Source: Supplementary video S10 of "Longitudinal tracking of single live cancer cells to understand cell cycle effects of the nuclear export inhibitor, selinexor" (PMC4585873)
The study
The authors follow single human HT1080 fibrosarcoma cells by long time-lapse microscopy to relate cell cycle stage to cell fate under selinexor, which binds the export protein exportin-1, and under other cell cycle drugs.

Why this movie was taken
It is a control for the selinexor movies. The cells are in 1 µM KPT 301, a stereoisomer of selinexor. They stably express the FUCCI reporters: mKO2-hCdt1 (red, G1-phase) and mAG-hGeminin (green, S, G2 and mitosis until anaphase); both together look yellow (early S-phase). Single panel, phase-contrast overlaid with red and green fluorescence. The followed cell is in the centre of the field; neighbours may enter view. One frame every 10 min; the printed clock runs from 0 h to 15 h. No scale bar is given.

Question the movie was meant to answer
How do the shape and FUCCI colour of the central cell change over time in the control compound, and what becomes of it?

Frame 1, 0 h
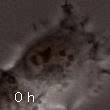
The system is a single HT1080 fibrosarcoma cell whose cell cycle can be read from two reporters, each destroyed by a different ubiquitin ligase. In G1, APC/C-Cdh1 degrades geminin, so only mKO2-hCdt1 builds up in the nucleus. At S-phase entry SCF-Skp2 begins to remove the Cdt1 reporter while APC/C-Cdh1 shuts off, so mAG-hGeminin rises and stays until APC/C destroys it in mitosis. Selinexor blocks the cargo-binding groove of exportin-1, which carries proteins such as p53 out of the nucleus. KPT 301 should bind poorly: in mammary cells at the same 1 µM it failed to trap FBXL5 in the nucleus, as selinexor does [PMC4633607]. This cell is therefore expected to show what cycling looks like when export is largely spared.

The cell is now in interphase: it lies flat and spread, and its large nucleus holds several phase-dense nucleoli, which would disassemble in mitosis. The nucleus carries little of either reporter, mostly mKO2-hCdt1 with a weaker trace of mAG-hGeminin. That fits very early G1, with the last geminin still being cleared after a recent division, but the G1/S boundary, with Cdt1 falling and geminin just appearing, could look similar. A cell beside it carries the same faint pair and could be its sister, though no division has been seen. The next rise or fall of each reporter will decide.

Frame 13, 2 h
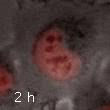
The cell is progressing through early G1. mKO2-hCdt1 builds up steadily in its nucleus, from barely detectable to strong over about 2 h, while the trace of mAG-hGeminin present at the start sinks to background within about 40 min. Falling geminin with rising Cdt1 settles the earlier question: the cell was finishing the clearance that follows mitosis, not approaching the G1/S boundary. APC/C-Cdh1 is probably still removing the last geminin, while the Cdt1 reporter is made and matures faster than it is destroyed because SCF-Skp2 is low. The neighbour with the same faint pair shows the same early shift toward Cdt1 while in view, as a sister would, though the division itself was not seen.

The kidney-shaped nucleus curves around a cluster of phase-dense granules, probably perinuclear organelles gathered near the centrosome. Indentation, nucleoli and granules swing round together by roughly 120 degrees, so the nucleus has rotated with them, or the whole cell has turned. The surroundings change while the cell stays centred, which suggests it is migrating. In other migrating cells, microtubule motors and actin flow turn and shape the nucleus. Its nucleoli stay intact, so the cell remains in interphase.

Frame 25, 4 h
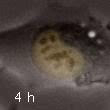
The cell is crossing from G1 into S phase. mKO2-hCdt1 keeps accumulating and peaks near 3 h, the last of its brightening coming as the nucleus shrinks in outline. mAG-hGeminin becomes detectable in the same nucleus just before that peak, at about 2 h 40 min, and climbs through the next hour; by 4 h the two overlap and the Cdt1 reporter has fallen by about half. In other human cells, Cdk2 and Emi1 shut off APC/C-Cdh1 at this point, so geminin survives, and Skp2 begins to clear this Cdt1 reporter. Losing Cdt1 and having geminin block what remains keeps replicated origins from being licensed again. DNA synthesis itself is not seen. A neighbour keeps only the Cdt1 reporter while in view, so the switch belongs to this cell's own timing.

The cell also becomes more compact near 3 h, then stretches into a tapered spindle, as migrating fibrosarcoma cells do. The nuclear indentation shallows and deepens again alongside the dark perinuclear cytoplasm, so the nucleus is probably being deformed by the moving cell. Its nucleoli persist, so this is not mitotic rounding.

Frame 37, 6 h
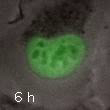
The cell is now well into S phase, or S/G2 as far as these reporters can tell. It destroys mKO2-hCdt1 quickly: the mixed signal at 4 h is nearly all mAG-hGeminin within about 50 min, while geminin climbs at a steady pace from 4 to 6 h. The contrast fits proteolysis, probably by SCF-Skp2, against gradual synthesis with APC/C-Cdh1 off. Passing neighbours still carry strong mKO2-hCdt1, so bleaching or a lost channel cannot explain its disappearance. Geminin alone does not mark where S phase ends and G2 begins.

The nucleus also enlarges in outline by about a fifth, which fits growth as DNA is copied, although the cell spreads flatter at the same time and would widen it too. It turns by tens of degrees, mostly before about 5 h, then holds its orientation. Its nucleolar pattern stays recognisable, and the granular perinuclear cytoplasm moves round with the indentation, suggesting that nucleus and probable centrosomal region reorient together. The spindle-shaped cell broadens, probably as its migration polarity changes. Intact nucleoli and a sharp nuclear boundary show no mitotic entry, while KPT 301 has not prevented this cell from progressing past the G1/S transition.

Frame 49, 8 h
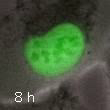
The cell continues through S phase or S/G2, with APC/C-Cdh1 evidently still off: mAG-hGeminin keeps accumulating at much the same pace through both hours, and mKO2-hCdt1 does not return. Because degradation is blocked, the level probably reflects continued synthesis, so it works more as a running total than as a marker of the S/G2 boundary. The nucleus widens by a further seventh or so, so its total geminin rises faster than its brightness alone suggests; replication and growth probably enlarge it, though flattening may add to the outline. The reporter stays in the nucleus, as its design predicts, so its location says little about whether KPT 301 spares exportin-1.

The nucleus has not stayed put as it seemed to by 6 h. Its nucleoli turn together by roughly 20 degrees, while the lobe beside the indentation lengthens toward the granular perinuclear cytoplasm. The indentation still faces those organelles, which supports the idea that they and the nucleus reorient as a unit, probably through microtubule motors and actin. The nucleoli look fainter only because geminin outshines the phase contrast; they persist inside a smooth nuclear boundary, and the cell has not rounded, so mitosis has not begun.

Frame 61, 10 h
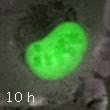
The cell is still in S phase or G2, building up geminin ahead of mitosis while APC/C stays off. mAG-hGeminin is nearly level at first, then climbs from just before 9 h and is clearly stronger by 10 h, with no return of mKO2-hCdt1. Continued synthesis without destruction probably explains the rise. Roughly six hours after the G1/S switch, the cell may be nearing or already in G2, but the reporter cannot show that. A passing neighbour also carries geminin, so this cell is not alone in reaching this state under KPT 301.

The nucleus rocks rather than turning steadily: it tilts one way soon after 8 h, then swings back by about 9 h and largely holds its angle. As it swings back, the granular cytoplasm stretches into a band along the indentation, then gathers into an arc there by 10 h as the cell spreads. This fits shifting cytoskeletal forces on nucleus and organelles during migration. Nucleoli persist and the cell stays flat, so mitotic entry is not visible.

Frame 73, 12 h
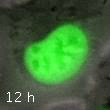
The cell is probably in late S phase or G2, still stockpiling geminin with APC/C held off. mAG-hGeminin brightens only slightly in the first hour, then more between about 11 and 12 h, but the nucleus widens during that first hour, so its total geminin rises throughout. The near-plateau therefore reflects reporter spread over a larger nuclear outline more than a pause in synthesis. mKO2-hCdt1 stays absent. About eight hours after the G1/S switch, G2 is likely, but the reporter cannot confirm it, and the brightest parts of the nucleus now reach the display limit.

The nucleus rocks again: it tilts upright over the first hour, then swings back to nearly its 10 h angle. It ends nearly a tenth larger in outline and broader across its short axis, with the indentation still facing the granular cytoplasm. Those perinuclear organelles lose their compact arc and look more scattered by 12 h. In migrating RPE1 cells the Golgi leaves the centrosome in S phase and spreads around the nucleus by G2 [PMC7290758], and a similar loosening could contribute here, although these granules are unlabelled and cell spreading or softer focus could do the same. Nucleoli hold their pattern and the cell stays flat, so neither nucleolar disassembly nor mitotic rounding has begun. A geminin-positive neighbour comes into view, again showing that KPT 301 permits S-phase entry or beyond.

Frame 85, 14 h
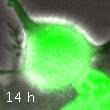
The cell has entered mitosis, ending its long S/G2 period. Its nuclear envelope opens between about 13 h 30 min and 13 h 40 min: mAG-hGeminin, confined to the nucleus until then, floods the cytoplasm, leaving only a blurred nuclear outline. Cdk1-cyclin B probably drives this by phosphorylating lamins and nuclear pore proteins. A transient interphase rupture is unlikely, because the cell then rounds up. By 14 h it has drawn in its flat margins, gained a bright phase edge and kept tapering processes, as expected when adhesions loosen and cortical actomyosin contracts.

In the last half hour before opening, the nucleus contracts by roughly a tenth and its indentation deepens to more than twice its earlier depth, while dark perinuclear cytoplasm packs into it at about 13 h 20 min. The nucleoli remain visible up to 13 h 30 min and are gone in the next frame, so their final loss coincides with envelope opening. In other cells, dynein pulls on microtubules and tears the envelope as mitosis begins [PMC5974750], so the deepening notch may be similar.

Geminin remains high, so APC/C has not yet destroyed it and anaphase is not evident. Chromosomes are unlabelled, so prometaphase and metaphase cannot be separated. An adjoining neighbour keeps geminin inside its nucleus.

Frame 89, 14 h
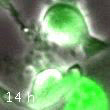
The cell leaves mitosis and divides. It stays rounded with high geminin for roughly 20 min, probably while the spindle checkpoint restrains APC/C. Within the next 10 min it lengthens and narrows at the waist, and 10 min later there are two rounded daughters. This is anaphase followed by furrowing, probably driven by an actomyosin ring placed by the spindle, although chromosomes and ring are unlabelled.

mAG-hGeminin weakens as the waist appears and falls further in the daughters. The adjoining interphase neighbour stays bright, so bleaching is unlikely; APC/C is probably destroying geminin along with securin and cyclin B. Some signal remains, mostly because degradation is still under way. mKO2-hCdt1 has not yet returned.

One daughter keeps a tapering process and the other presses against the neighbour, with rounded bulges nearby that may be cortical blebs. Thin granular material lies between the daughters, but no midbody is resolved, so abscission cannot be judged. This cell has divided in KPT 301, about ten hours after its G1/S switch.

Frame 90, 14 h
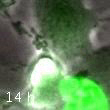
The daughters are exiting mitosis at different paces. Within the same clock hour, the one away from the bright neighbour loses its rounded, phase-bright edge and becomes a broad, flat sheet, probably as Cdk1 activity falls, cortical tension relaxes and integrin adhesions re-form. Its sister stays rounded against the neighbour; crowding or slower adhesion may delay it.

mAG-hGeminin drops to a faint haze in the flattened daughter and weakens in the rounded one, while the neighbour's nucleus stays bright. APC/C, probably passing from Cdc20 to Cdh1, appears to be still clearing geminin, which would allow origins to be licensed again. Flattening thins the cell and exaggerates the dimming, and phase glare obscures the level in the rounded sister.

mKO2-hCdt1 has not returned, so both daughters are probably entering G1 with little of either reporter, much as the mother began at 0 h. Neither a re-formed nucleus nor a midbody is clear, so abscission remains unresolved.

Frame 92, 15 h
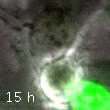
Both daughters are moving out of mitosis into early G1, and the slower one is catching up. In about 20 min the rounded sister loses the intense phase glare over its top and shows a broader, darker interior, though a bright crescent remains. It is probably starting to flatten as cortical tension relaxes, so its delay against the neighbour is one of pace, not an arrest.

APC/C, by now probably with Cdh1, keeps clearing mAG-hGeminin. The flat daughter loses roughly 70% of its remaining signal in these 20 min and its sister also dims, while the adjoining neighbour stays bright. Daughters of the same line in another movie from this study, tracked from mitosis with no drug named, clear geminin at a similar pace, so KPT 301 does not obviously slow mitotic exit. Several dark bodies stand out in the flat daughter, perhaps re-forming nucleoli or perinuclear granules; without a clear nuclear boundary I cannot tell which.

A very faint mKO2-hCdt1 signal may be appearing over the flat daughter, weaker than the mother's at 0 h and too close to background to call a return. The daughters abut along a narrow border, but abscission is unresolved. In KPT 301 this cell has gone from G1 through division to two daughters that look viable so far.

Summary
FUCCI reports two opposed proteolytic programmes: SCF-Skp2 clears the Cdt1 reporter in S phase, and APC/C clears geminin from anaphase through G1. This HT1080 cell begins flat, with faint mKO2-hCdt1 and a trace of mAG-hGeminin that fades within about 40 min, so it had probably divided not long before. Nuclear mKO2-hCdt1 accumulates to about 3 h, as in G1. mAG-hGeminin appears just before that peak; both overlap at about 4 h, and the Cdt1 reporter is nearly gone within the next hour, marking S-phase entry. Geminin builds up through S and G2, whose boundary these reporters cannot show, while the nucleus enlarges and the migrating cell repeatedly turns and deforms it. Between about 13 h 30 min and 13 h 40 min geminin floods the cytoplasm as the nuclear envelope opens, probably under Cdk1-cyclin B. The cell rounds, then elongates, furrows and divides within the 14 h clock hour as geminin falls. By 15 h one daughter is flat and almost geminin-free; its sister is still partly rounded. Both appear to be entering G1.

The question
The movie answers the question clearly for this one cell. The cell goes from flat with faint mKO2-hCdt1 (0 h), through reporter overlap (about 4 h), to a flat cell with strong nuclear mAG-hGeminin (6 and 10 h), then rounds and divides into two daughters that lose geminin (14 and 15 h). It neither arrests nor dies in KPT 301. A cell in movie S1, with no drug named, takes about 15 h between divisions and shows the same sequence; a daughter born in selinexor (S14) still holds only mKO2-hCdt1 more than a day later. The answer is partial on three points: mKO2-hCdt1 has at most begun to return in the daughters, abscission is unresolved, and their later fate lies beyond 15 h. Without export measurements, one cell cannot show that exportin-1 is fully spared.

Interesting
1. The nucleus keeps an indentation facing the granular cytoplasm while it rocks (6 and 10 h), and the notch more than doubles in depth in the last half hour before envelope opening. Centrosomal microtubules and dynein may couple them. The association is clear, the mechanism a guess. Label centrosomes and lamin, then inhibit dynein or depolymerise microtubules.

2. The sisters flatten at different paces: the one pressed against the interphase neighbour stays rounded longer (14 and 15 h). Contact may delay adhesion, or the sisters may differ intrinsically. The delay is clear, its cause uncertain. Compare many pairs, isolated or touching, on micropatterns with a paxillin reporter.

3. The nucleus grows by roughly 70% in outline between 2 and 12 h. Geminin brightness levels off after 8 and 10 h, yet total nuclear geminin keeps rising, so the apparent steps are largely reporter spread over a larger nucleus. The enlargement is clear; whether it is volume growth or flattening is not, and display scaling limits the totals. Measure nuclear volume and integrated geminin in raw z-stacks alongside a PCNA reporter, which would also place the S/G2 boundary.

